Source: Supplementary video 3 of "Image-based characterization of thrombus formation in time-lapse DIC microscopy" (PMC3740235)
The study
The authors injure the wall of the caudal aorta of living, anaesthetised 3–4-day-old zebrafish larvae with a laser pulse, film the blood cells, and develop software that outlines the thrombus and the aorta from their motion patterns.

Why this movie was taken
It compares automatic tracking with manual outlines on one of four test sequences (which one is not stated). After a title card, the same label-free DIC view is shown twice: top left with hand-drawn contours ("Ground truth"), bottom left with software contours ("Estimated"). Green outlines the thrombus, red the aortic vessel; neither is a fluorescent marker. At right, a graph plots both surface areas in time, in the same colours, with solid and dotted curves. No genotype or gene knockdown is stated. Recording was at 25 frames per second with a 40× water objective; field about 110 × 70 µm; images registered to the first frame. No clock or scale bar; playback speed is not stated.

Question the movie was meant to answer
How do the thrombus and aortic areas change after injury, and how closely do software outlines match manual ones?

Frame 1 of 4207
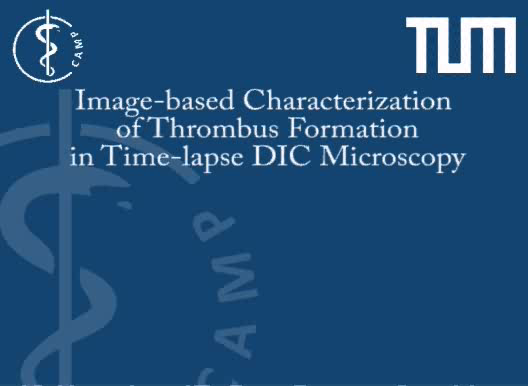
The system is the caudal aorta of a living zebrafish larva, a narrow artery carrying blood from the heart toward the tail. A thin endothelium lines it, and plasma, nucleated red cells and far fewer thrombocytes, the nucleated fish counterpart of platelets, pass through in heartbeat-driven pulses. Intact endothelium normally keeps these cells from sticking. From other work, wall damage exposes collagen and tissue factor: thrombocytes adhere, partly through von Willebrand factor, activate and bind one another through integrins, while thrombin converts fibrinogen to fibrin that stabilises the plug. At 3–4 days, however, thrombocytes are only becoming numerous: one study finds enough to contribute to thrombosis only after about four days, and at 3 days a laser-injured vein still occludes, but not without fibrinogen [PMC7826895]. Fibrin and trapped red cells may therefore matter as much here. Flow both delivers new cells and pulls loosely attached ones away, so thrombus size reflects a balance between capture and loss.

The laser injury tests that balance. Label-free DIC shows cells by refractive-index gradients, so arrested cells can be separated from the flowing column by their motion, but thrombocytes, trapped red cells and fibrin cannot be identified molecularly. The outlined areas will report how much of the imaged plane is occupied by thrombus and by vessel, not the clot's volume or composition.

This frame is only the title card; no vessel or blood cell is visible, so whether flow is intact or a thrombus has already begun cannot yet be judged.

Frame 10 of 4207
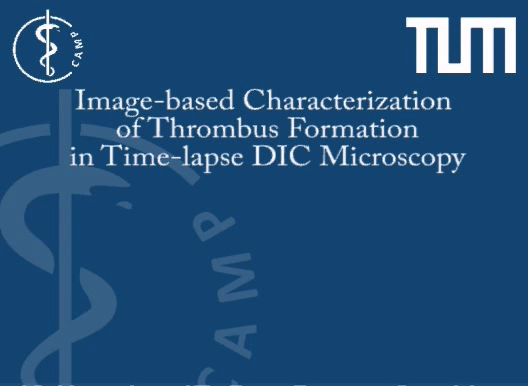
The larva's aorta and blood cells are still out of view: the title card remains, so this interval gives no evidence about flow, wall injury or thrombus growth. Nor can these frames count as time after injury, since the recording has not begun to play and the moment of the laser pulse is not marked.

When the vessel appears, the first thing to establish is whether its blood cells are still streaming past the wall or some have already arrested there. Arrested cells beside a moving column would mean that adhesion had begun while the artery was still open. Halted cells across the whole lumen would fit occlusion, but also a weak heartbeat under anaesthesia or a vessel constricted by the injury, so stillness alone would not prove a clot.

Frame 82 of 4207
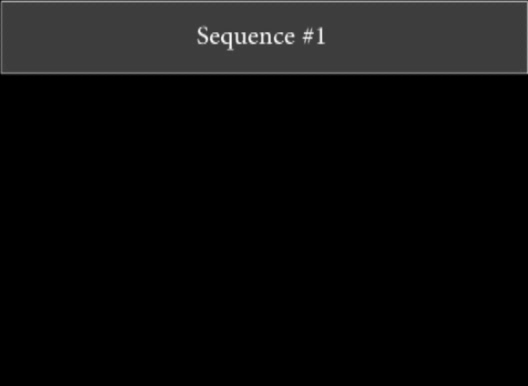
The aorta and its blood cells are still not in view, so nothing can yet be said about flow, adhesion or clot growth. The title card now lists two recordings, Sequence #1 and Sequence #2, and the heading introduces the first. That settles which test sequence comes next, and it means the earlier framing of a single larval aorta may be too narrow: the movie probably covers two injuries, perhaps in different larvae.

This matters for reading the thrombus. Injury depth, local flow and the number of circulating thrombocytes can all differ between recordings, so each clot should be followed against its own vessel. A sudden change in thrombus or aortic area at the switch to Sequence #2 would be a change of recording, not embolisation, dissolution or constriction.

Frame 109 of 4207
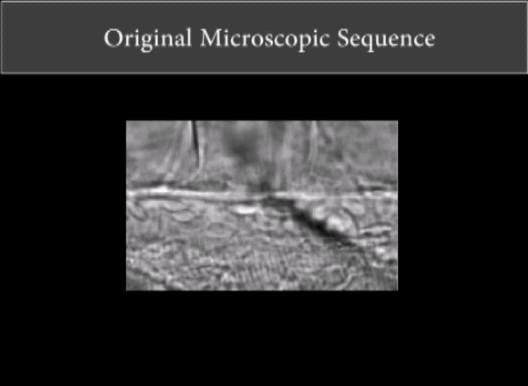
The caudal aorta is now in view and open, and blood appears to move through it in pulses. Just beneath the notochord, the blood cells first smear into streaks along the vessel and then, four frames later, resolve into separate ovals with clear outlines. Cells that cross many micrometres during one exposure blur, while slow cells look sharp, so these moments probably catch systolic surge and diastolic slowing. If playback is real time, about 0.16 s separates them, a plausible fraction of a larval heartbeat. The ovals fit red cells by shape and abundance.

A dark oblique band across the vessel and rounded bright bodies beside it largely hold their place as the stream changes. The bodies could be cells already arrested at a wound, but a myoseptum or pigment cell could make the band, and overlying tissue the bodies. No laser pulse or clot growth is visible, and this unannotated view gives no area measurements yet.

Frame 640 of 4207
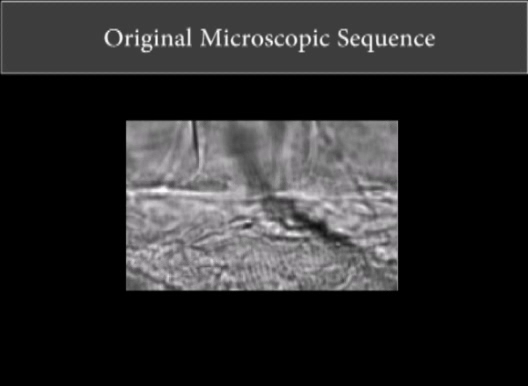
The aorta is building a thrombus on the side of its wall facing away from the notochord, while blood keeps moving past. Elongated cells lodge ahead of the oblique band, and from about frame 297 the patch keeps nearly the same pattern from view to view while the lumen beside it changes completely. By 640 this deposit runs to the band as a line rising toward the notochord. The line is the clot's flow-facing edge rather than a bending wall, because the tissue texture beneath it does not move.

Beside the band, refractile material appears as a crescent, a compact body or several bodies. It changes strongly between views at first and becomes more persistent late in the interval, which fits cells being caught, deformed and replaced before some hold. Thrombocytes cannot be told from trapped red cells. Blurred or shifting contents elsewhere argue against occlusion.

The shadow over the notochord is neither clot nor pigment: pale gaps run through it and briefly restore the notochord's own brightness. It is a blood-filled side vessel, probably an out-of-focus intersegmental vessel, and its red cells keep moving up to 640. The dark band across the aorta itself holds its place and may still be pigment or overlying tissue.

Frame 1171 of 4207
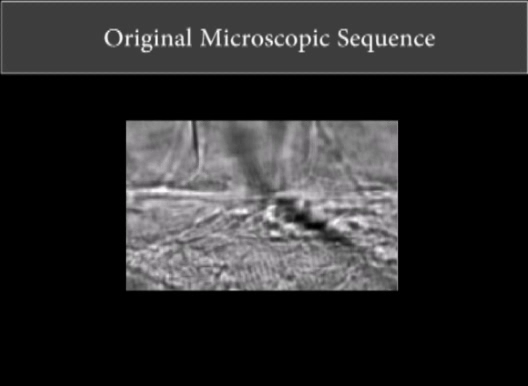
The thrombus is becoming a larger, more persistent aggregate that takes up more of the lumen. The sloping deposit ahead of the band stays attached, and refractile bodies beside the band settle: from about frame 729 they largely keep their pattern through to 1171, although individual members still shift. That persistence strengthens the case for adhesion over cells merely passing.

Elongated bodies beyond the band, conspicuous through frame 905, have largely gone by 1083, when streaks run close to the notochord-side wall; refractile bodies are there again at 1171. This fits a loosely held tail that sheds and recaptures cells, though some may simply be slowed in transit.

The side vessel over the notochord meanwhile loses its flow. Pale gaps pass through it up to about 665, a last change appears at its lower end near 713, and its dark column then stays motionless through 1171, presumably packed with stationary red cells. The clot lies close to its lower end, so it may be blocking the branch or starving it of pressure, but an unrelated stoppage cannot be excluded. The aorta itself is not occluded: cells on both sides of the clot still change from view to view. Thrombocyte bonds and fibrin may both hold the core; neither can be seen.

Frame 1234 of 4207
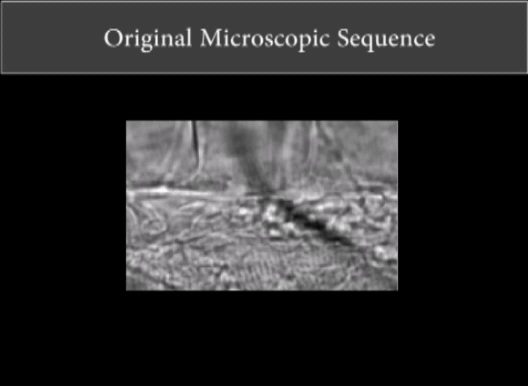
The thrombus core is now behaving as a firmly held plug rather than a rapidly exchanging cluster. The refractile bodies beside the band keep nearly the same arrangement from frame 1171 to 1223, and most are still recognisable at 1234. With blood still passing, this steadiness suggests that bonds to the wall and between cells now resist the drag. Integrin-bridged thrombocytes could provide that strength, perhaps with fibrin.

Around the core, blood in the aorta stays mobile. An elongated cell or streak lies along the clot's sloping, flow-facing surface at 1203, a streak runs close to the notochord-side wall just beyond the band at 1213, and the lumen on the other side is smooth again by 1223. A narrow channel therefore probably remains between clot and notochord. The side vessel over the notochord, by contrast, shows no movement, so the aorta still flows although this branch has stopped.

At 1234 distinct curled and rounded cells crowd the lumen on both sides. One such moment fits diastolic slowing better than sudden clot growth or occlusion; lasting arrest would need the same cells to stay put.

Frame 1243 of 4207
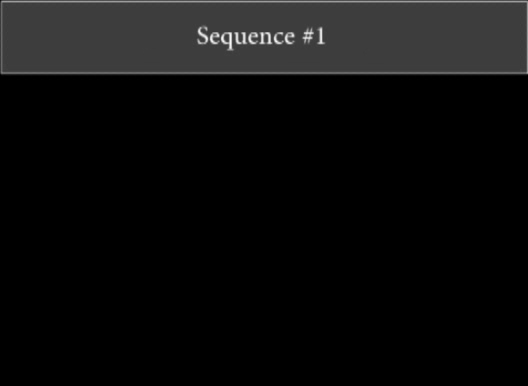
The thrombus and its vessel leave view because the unannotated recording has ended, not because the clot detached or dissolved; the screen is empty apart from the Sequence #1 heading. The last view therefore leaves one question open: the crowded, sharply outlined cells on both sides of the core could have been in a diastolic pause or at the start of lasting arrest, and no later beat is shown to decide between them.

Since the heading still names Sequence #1, the same injury will probably be replayed with outlines. If so, a smaller thrombus at the restart would mean an earlier time, not clot loss, renewed movement in the side vessel would not mean reperfusion, and growth should not be counted as a second response. The measured areas could then test the reading so far: that a lasting core grows across the lumen while its edges exchange cells.

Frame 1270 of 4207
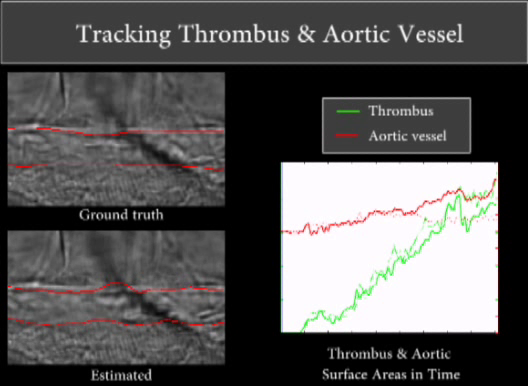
The aorta is back at the start of the same injury, before a measurable clot: both views outline the vessel but no thrombus. The fixed oblique band is already there, so it is not clot, and the rounded bodies seen beside it at frame 109 were probably not clot either.

The graph already shows the whole response, so it previews rather than tracks. Thrombus area stays at zero briefly, rises, pauses with a small dip, then climbs for most of the recording, as if capture outpaces loss. Late on, the solid curve falls sharply and recovers, which could be shedding, but the broken curve dips much less, so the outlining may exaggerate it.

Aortic area drifts upward by the solid curve, and by the broken one rises, then falls back slightly. Neither shows sustained overall constriction; local narrowing remains possible. Separate unnumbered axes make the curves' crossing meaningless as evidence of occlusion.

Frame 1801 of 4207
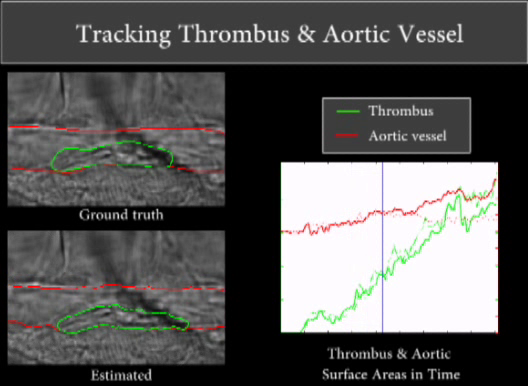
The aorta is now building a wall-anchored thrombus that spreads along the vessel first and thickens later. Adhesion becomes measurable near frame 1390, as a low patch about 14 µm long on the wall opposite the notochord, and reaches about 33 µm by 1441 in the manual outline. It then holds nearly that length until about 1609 and even loses some area, perhaps while weakly bound cells are lost as fast as others attach. Its far end next advances to the oblique band by 1713 while the other end stays put, and by 1801 its surface has risen toward the notochord. Captured cells, whether thrombocytes or fibrin-trapped red cells, probably provide new landing surfaces; flow direction is unclear, so downstream growth cannot be claimed.

The clot now spans roughly 60 µm and well over half the lumen's depth. Its base bows inward although total aortic area rises slightly, consistent with local deformation without overall constriction. Streaked cells beyond the band at 1713 lie outside both outlines, so they were probably passing. Pale gaps still run through the side vessel over the notochord, so that branch is still flowing. The outlines disagree on the clot's end by 1801.

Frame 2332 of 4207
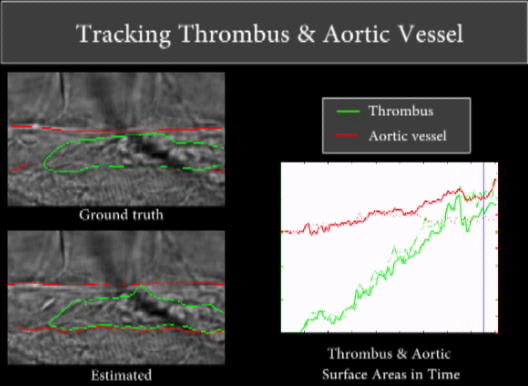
The thrombus is growing mainly beyond the band and rising toward the notochord, so it nearly spans the aorta. By 2332 it runs at least 90 µm to the edge of the field, and its manually outlined crest lies within about 1–2 µm of the notochord-side wall. Rounded cells pack in beyond the band from 1889 onward, probably bound by the clot or trapped in slowed flow beside it. The opposite end shifts back and forth with little net advance, perhaps as loose cells exchange. Streaked cells at 1978 show blood still passing then, and blood could also bypass the clot out of plane, so aortic occlusion is not established.

The side vessel over the notochord stops. Its last pale gaps pass by about 1833 in the manual view and 1873 in the software view, then its dark column stays still, as in the raw recording. The clot's crest is rising under its lower end at that time, which fits a blocked or pressure-starved branch without proving it.

The late dip in the solid curve looks largely like tracking error: the software contour spikes across the notochord-side wall at 2155, then stops short of the manual clot at 2243. The solid curves are therefore probably software, leaving aortic widening doubtful. The clot's base has flattened, so the earlier inward bow was not sustained narrowing.

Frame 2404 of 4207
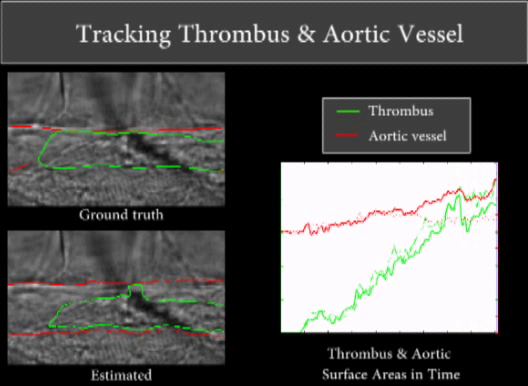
The thrombus is holding as a nearly lumen-spanning plug, with little lasting growth, as Sequence #1 reaches the end of its graph. The manual outline runs against the notochord-side wall at 2404, but its open end alternates between blunt and tapered (blunt at 2356, tapered at 2368–2392, blunt again), so the final larger shape is not secure evidence of advance. Loosely caught cells probably collect there and leave while the packed core stays put.

Blood still moves: elongated cells lie ahead of the clot at 2368 and 2380 and are gone by 2392, when distinct cells appear beyond the band near the notochord. The software leaves that strip open, so part of what the manual outline counts as clot may be slow or leaking flow. The two views show different passing cells at 2332, so they may not be simultaneous.

The software's knob touching the wall sits on the fixed band, probably shadow mistaken for arrested cells. The late rise in its aortic area matches an outward-shifted software wall, without clear tissue movement.

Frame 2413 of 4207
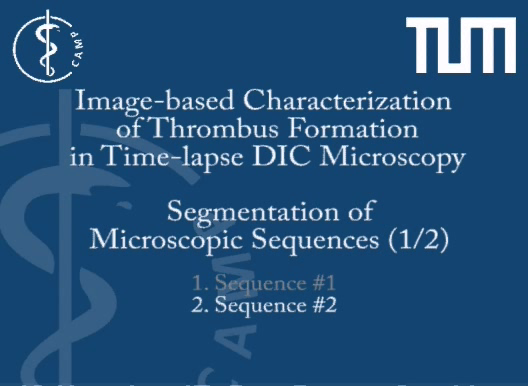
The first larval aorta leaves view with its thrombus still in place. The recording ends here, so the disappearance is not embolisation or lysis, and Sequence #2 is now announced. Whether that plug later sealed the artery, shed cells or was dissolved by fibrinolysis therefore stays unknown; the last views showed a nearly lumen-spanning mass with some cells still moving around it.

The next recording can show which features of the first response recur: a short delay before adhesion, an early stall, then spread along the wall before thickening toward the opposite side. If they do, they more probably reflect how thrombocytes capture one another under flow; if not, injury depth, local shear or thrombocyte supply could explain the difference. Two clots would still be a small sample, and neither injury's laser dose nor the larva's heart rate is given.

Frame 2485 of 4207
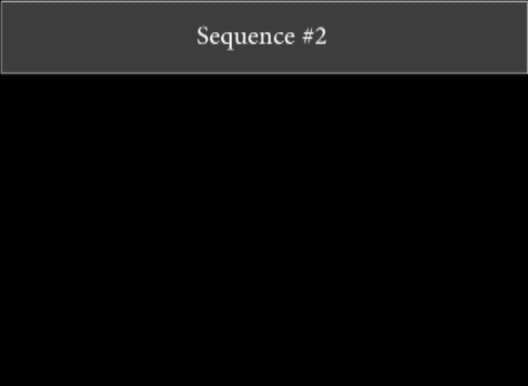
The second larval aorta is not yet in view: only the Sequence #2 heading is shown, so this interval gives no evidence about its flow, wall or thrombus. These blank frames also say nothing about how quickly thrombocytes respond to the injury, since the laser pulse is not marked.

The first recording suggests how to read the next vessel. Bodies that stay fixed from the outset, as the oblique band did, are more likely pigment or overlying tissue than clot. Cells that sharpen for a moment may only be slowing between heartbeats, so adhesion is better judged by the same cells holding their place through several pulses while others stream past. If the raw recording again precedes the outlined one, the two passes will show one injury, not two responses.

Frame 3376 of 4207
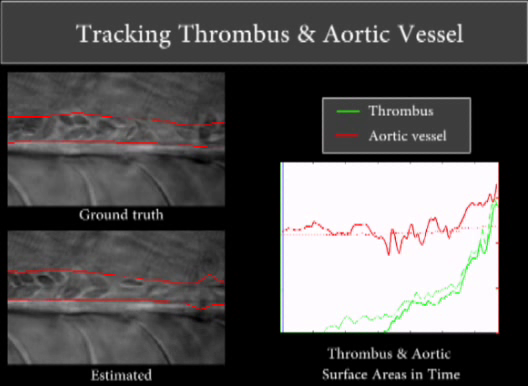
The second aorta has just played its whole raw response and now returns to the start with outlines. Through about frame 2617 oval cells, probably red cells, stack, tumble and stream past, and none holds its place for long. A few cells then begin to linger on the wall opposite the notochord, and from about 2961–3017 a compact cluster stays put while the lumen beside it keeps changing. It holds its shape through roughly 3193, then lengthens and thickens until by 3345 dark elongated cells lie obliquely stacked in a mass over 50 µm long that nearly spans the lumen. Cells still change beyond it to the end, so complete occlusion is not shown. Their size suggests that trapped red cells make up much of the clot.

The dark bodies at the far end are cells, not pigment: they change in every view along a vessel that crosses the aorta and continues over the notochord, probably an intersegmental vessel joined to the vein. It keeps flowing throughout.

At 3376 both views outline vessel alone because the replay has restarted. The graph previews slow thrombus growth, a late steep rise and a nearly steady broken aortic curve, against overall constriction; the solid thrombus curve starts much later than the broken one.

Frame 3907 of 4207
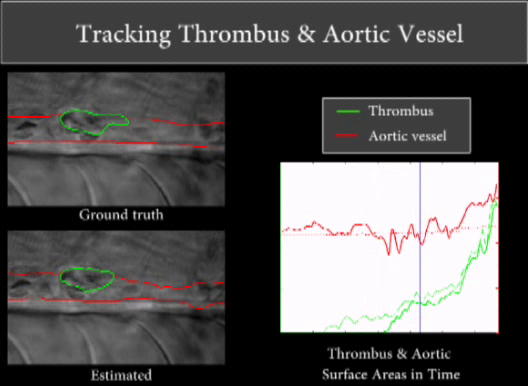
The aorta's replay shows the thrombus building on the wall opposite the notochord, slowly at first and then faster, while blood keeps passing. The first manually outlined patch, at 3537, is about 11 µm long, one or two cells' worth. It remains a shallow deposit about 20 µm long through 3730, probably because few cells bind firmly. By 3907 it is roughly 35 µm long and its crest covers about two-thirds of the lumen. One end has stayed nearly fixed since 3641 while the other has extended as a thin tail, so recruitment favours one side, possibly the lee, though flow direction is unclear. Cells already held, thrombocytes or fibrin-trapped red cells, probably provide each new landing surface.

Delay, a slow phase, spread and thickening thus recur from the first injury. The software first marks clot at 3777, as a spot about 5 µm long, so it missed the early deposit; it also omits the tail, which may be loosely held. These two onsets match where the broken and solid thrombus curves leave zero, so the broken curve is manual and the solid one software. Changing cells beside the clot argue against occlusion. Its base lies slightly outside the vessel outline, where the wall already bulged beforehand, perhaps at the wound.

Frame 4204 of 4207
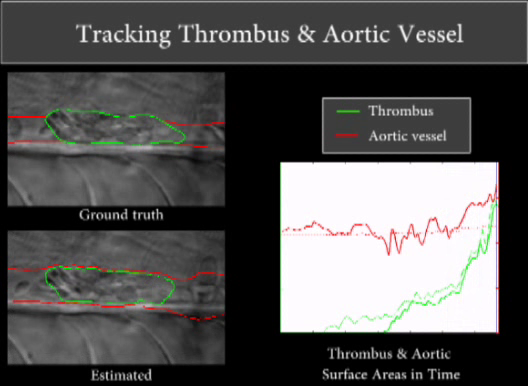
The aorta's thrombus has switched from slow growth to rapid filling and now nearly spans the lumen. Through 4055 the core thickens little, and looped or streaked cells beside it show that a channel remains. By 4105 the clot has lengthened from about 45 to 65 µm, and by 4204 it is about 70 µm long, with both outlines reaching the notochord-side wall. Once the channel narrows, slowed flow probably lets activated thrombocytes and trapped red cells accumulate faster, perhaps with thrombin feedback.

Both ends advance, so my earlier fixed end also gave way, by roughly 7 µm. The manual tail shortens at 4155 while the body thickens, perhaps from shedding or rearrangement, but the software tail stays longer, so loss is unproven. Dark elongated cells lie obliquely stacked at the near end, possibly packed by flow.

The manual outline first touches the notochord-side wall at about 4169, close to the end, and the raw pass showed cells still changing beyond the clot, so lasting occlusion cannot be claimed. The vessel crossing the aorta beyond the clot also keeps passing cells. The manual vessel barely changes; the software's late widening bulges into the notochord, an error.

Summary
The larval aorta carries pulsing blood past an endothelium that normally prevents adhesion. From other work, wall injury captures thrombocytes, which activate and bind one another, while fibrin stabilises the plug; at 3–4 days thrombocytes are only becoming numerous [PMC7826895], so fibrin and trapped red cells may contribute much. Thrombus size reflects capture against loss to flow.

In the first aorta (raw recording, frames 109–1234; outlined replay, 1270–2404), a low patch appears on the wall opposite the notochord near 1390. It stays about 33 µm long from 1441 to 1609, reaches the oblique band by 1713, then thickens, nearly spanning the lumen by 2332. A side vessel over the notochord, probably intersegmental, carries red cells early but stands still from about 715 in the raw recording (1833–1873 in the replay). Blood in the aorta still moves around the clot near the end.

In the second aorta (raw recording, 2513–3345; outlined replay, 3369–4204), a deposit one or two cells long is outlined at 3537 and stays shallow through 3730. It covers about two-thirds of the lumen by 3907, then lengthens rapidly after 4055 to about 70 µm, touching the notochord-side wall from about 4169. A vessel crossing this aorta keeps flowing throughout. Thrombocytes, trapped red cells and fibrin cannot be distinguished, and lasting occlusion is not shown. Playback speed is unknown, so frames cannot be converted to clotting times.

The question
The movie answers this partly. Thrombus area rises unevenly from zero in both aortas (1270–2404; 3369–4204), fairly steadily after an early stall in the first and with late acceleration in the second. Manual aortic area rises slightly then falls in the first, and stays almost steady in the second, so neither shows sustained overall constriction.

The software follows the main thrombus trend but misses the second clot's early stage (3537–3777) and makes a false spike and dip in the first at 2155–2243. Its aortic outline is less reliable: the late widening bulges into the notochord at 4204. The onsets of the two outlines in the second aorta identify the broken curves as manual and the solid ones as software, but the axes carry no numbers. With no marked laser pulse or uninjured control, injury delay and causation remain untested.

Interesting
1. Both thrombi hold nearly level before lasting growth (1441–1609; about 3630–3770). Early bonds may barely resist flow until activation or fibrin strengthens them. I am fairly sure of the slow phase, which is clearer in the first clot, and unsure of the cause. Labelled thrombocytes (*cd41*:GFP) with a calcium reporter would show whether growth resumes with activation; weakening integrin αIIbβ3 or removing fibrinogen would separate the two bonds.

2. The second thrombus fills the lumen rapidly once the channel narrows (4055–4204), and dark, elongated cells lie obliquely stacked at one end. Slowed flow may trap red cells, or thrombin may amplify growth. The acceleration is clear in both outlines; its mechanism is a guess. Slowing the heart while separately inhibiting thrombin, with flow measured and red cells and thrombocytes labelled, would separate these explanations.

3. Flow in the first aorta's side vessel stops while the clot is rising close to its lower end and the aorta itself still flows (665–713 raw; 1833–1873 replay). I am sure of the stop, because gaps between red cells pass before it and none afterwards, but not whether the clot blocked the branch, lowered its pressure or only coincided. An endothelial reporter with labelled red cells would show whether the branch is an artery or a vein and which way it flowed; repeating injuries closer to and farther from branch points would test the cause.

